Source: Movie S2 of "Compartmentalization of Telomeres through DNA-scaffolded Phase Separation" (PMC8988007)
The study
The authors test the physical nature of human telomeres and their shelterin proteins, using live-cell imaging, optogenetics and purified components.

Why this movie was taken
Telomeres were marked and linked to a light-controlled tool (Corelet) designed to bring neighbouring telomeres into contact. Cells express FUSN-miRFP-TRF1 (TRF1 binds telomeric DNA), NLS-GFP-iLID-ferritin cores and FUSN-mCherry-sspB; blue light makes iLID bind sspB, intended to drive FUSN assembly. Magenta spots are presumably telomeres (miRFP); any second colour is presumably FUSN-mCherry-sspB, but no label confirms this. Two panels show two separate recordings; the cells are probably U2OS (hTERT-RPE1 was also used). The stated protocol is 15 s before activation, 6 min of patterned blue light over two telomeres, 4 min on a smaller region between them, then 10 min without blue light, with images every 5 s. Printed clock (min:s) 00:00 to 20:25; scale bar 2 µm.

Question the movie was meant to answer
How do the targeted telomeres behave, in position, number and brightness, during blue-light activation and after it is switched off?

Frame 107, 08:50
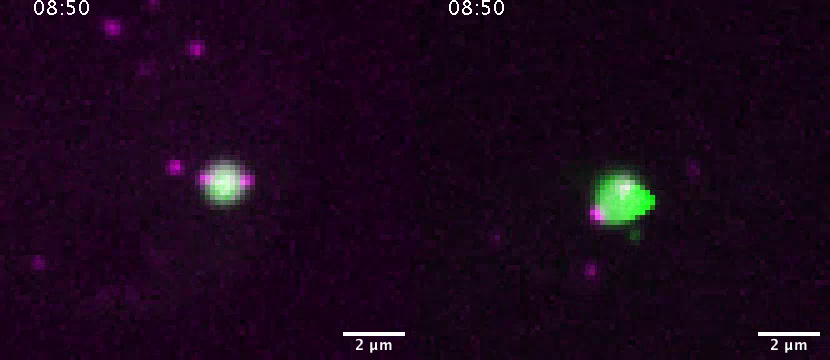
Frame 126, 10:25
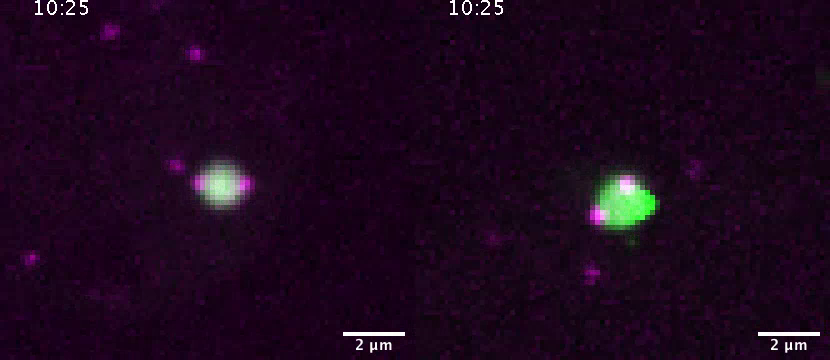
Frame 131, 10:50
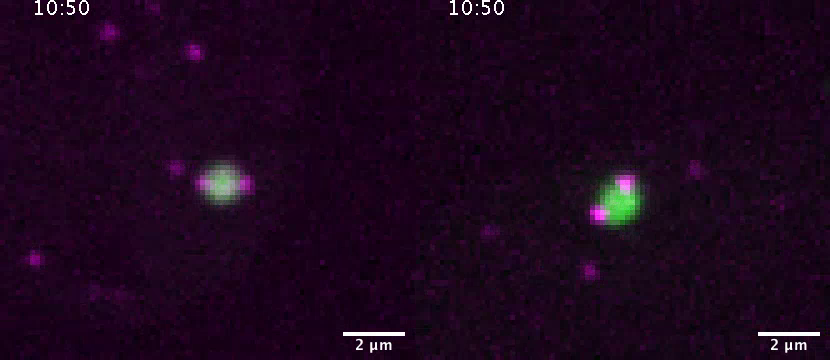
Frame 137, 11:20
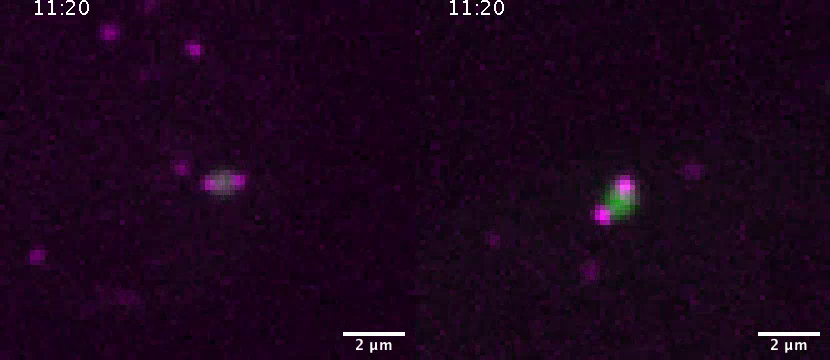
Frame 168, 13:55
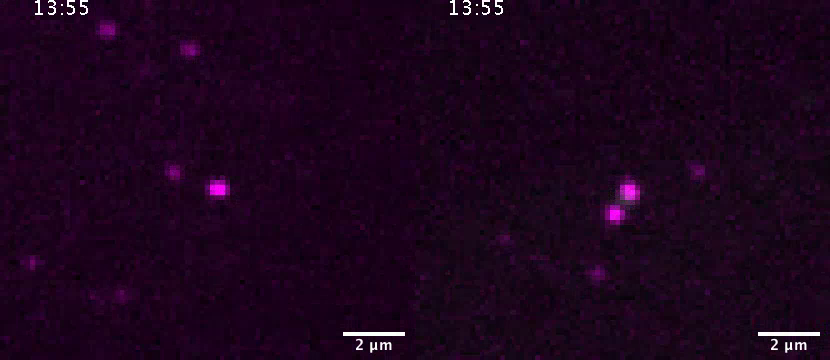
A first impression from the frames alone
Telomeres approach most closely while the FUSN bridge dissolves: the droplet acts as both tow and spacer. Frames: under light the left-hand TRF1 cores stay about 1.2-1.5 µm apart on opposite rims of the droplet. They close only after the scheduled light-off, to about 1.0 µm at 11:20, 0.5-0.6 µm at 11:45 and one focus by 12:10. The right-hand pair also closes in the dark, from about 1.3 to 0.85 µm by 12:40. Established: a liquid wetting two bodies exerts capillary force, and its volume sets how far apart surface-bound bodies sit. Inference: a growing droplet keeps surface-seated telomeres apart, and a shrinking one reels them in. On this view, switching the light off is the active step for contact, which the background does not predict.

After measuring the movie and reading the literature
Shrinking droplet pulls two chromosome ends together
In all three filmed pairs, two chromosome ends stuck to a light-made droplet drew closer as the droplet dissolved after the light went off, and two of the three became one spot, as the source paper already reports; whether the growing droplet also pushes them apart is not shown.

Human telomeres are tethered and rarely meet. Here a light-induced FUSN droplet is grown on two neighbouring telomeres and then left to dissolve. The first reader saw them come closest in the dark and proposed that the droplet is both spacer and tow rope. What cannot be tested comes first: there is no force measurement, no 3D tracking and no constant-light control, so cause is inferred from motion.

The approach in the dark is real. It occurs in 3 of 3 bridged pairs: both panels here and one pair in Movie S3. In the left cell the cores sit on opposite rims of one droplet and close from 1.50 µm to one focus by 12:10, at about 14 nm/s, with the two brightnesses adding up. Artificial cores placed over the real droplets are recovered at their true spacing, so bright FUSN is not hiding closer cores. Four unlit telomere pairs never approached by more than 0.39 µm over the same time span. The right pair closes to 0.88 µm, then springs back to about 1.2 µm as the last FUSN fades, so 2 of 3 pairs end as one spot.

The spacer half is weaker. All three pairs ended the light phase wider than they were early in it, the right pair beyond its resting distance (0.97 to 1.28 µm). But about 8% of unlit windows widen as much, and once shared trends are removed the link to droplet size is weak in the left pair, absent in the right pair's early growth and moderate later. The right pair narrowed once while its droplet was large, and lagged when the droplet began to shrink; S3 spacing twice moved opposite to size. Nor is light-off the only step that brings telomeres closer: droplet fusion under light had already drawn the left pair in by about 0.5 µm.

The paper already states the supported part. Its text says the droplet shrinks and surface tension pulls telomeres inwards; Methods name deactivation as the step that pulls them together; Figure 1C-E draws and shows it for this very cell; and the Movie S2 legend describes both the merger and the recoil. Supplement legends agree, though its pictures could not be opened. What remains is a possible outward push during growth, in three pairs, in 2D, not separated from drift. A later paper by Strom and colleagues, seen only as a citation, may cover even that. The observation stands, the tow is already reported, and the spacer is unproven.

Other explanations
1. Cores already touching under light, masked by FUSN glow: injections recover true spacing and rim cores are visible. Under 5%.
2. Whole-nucleus shrinkage or drift: 4 unlit pairs do not close comparably. Under 5%.
3. One core bleached or left focus: brightness adds up; the authors' XZ view shows one spot. Under 3%.
4. FUSN on TRF1 alone holds the pair: S3 lacks that fusion and still closes; one pair only.
5. Widening in light is ordinary chromatin drift or rotation: not excluded, since 8% of unlit windows widen as much. About 60% against a push.
6. Cores move passively on the rim, with lag: right-pair lag and S3 mismatches fit a tether-dependent or delayed response better than spacing fixed by volume. Open.

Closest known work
PMC8988007 (source, opened; nearest): same movie, cells, dark-phase pull and recoil. Left over: only the measured spacing-versus-size curves and a tentative widening in light.
PMC13308056 (opened, passages): condensates pull microtubules together by capillary bridges in vitro; same physics, no telomeres or dissolving droplet in those passages.
PMC12952762 (opened, passages): OptoLoop brings loci together with CRY2-based clustering, not a wetting droplet.
Not openable: Strom et al. 2024, 'Condensate interfacial forces reposition DNA loci and probe chromatin viscoelasticity' (seen only as a citation) and Shin et al. 2018 (cited by the source). Searches did not return either. Strom's title suggests it covers this ground closely; content unread.

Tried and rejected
Masking (injections), duplicates, bleaching and drift. First reference tracks started in the wrong place and were redone. Jumps to about 1 µm in the left fit after frame 150 catch the neighbouring unlit telomere. I withdrew my earlier view that unlit pairs rule out drift for the widening: the added drift test does not support that. The raw growth-phase correlation (left and right 0.85) is mostly shared trend.

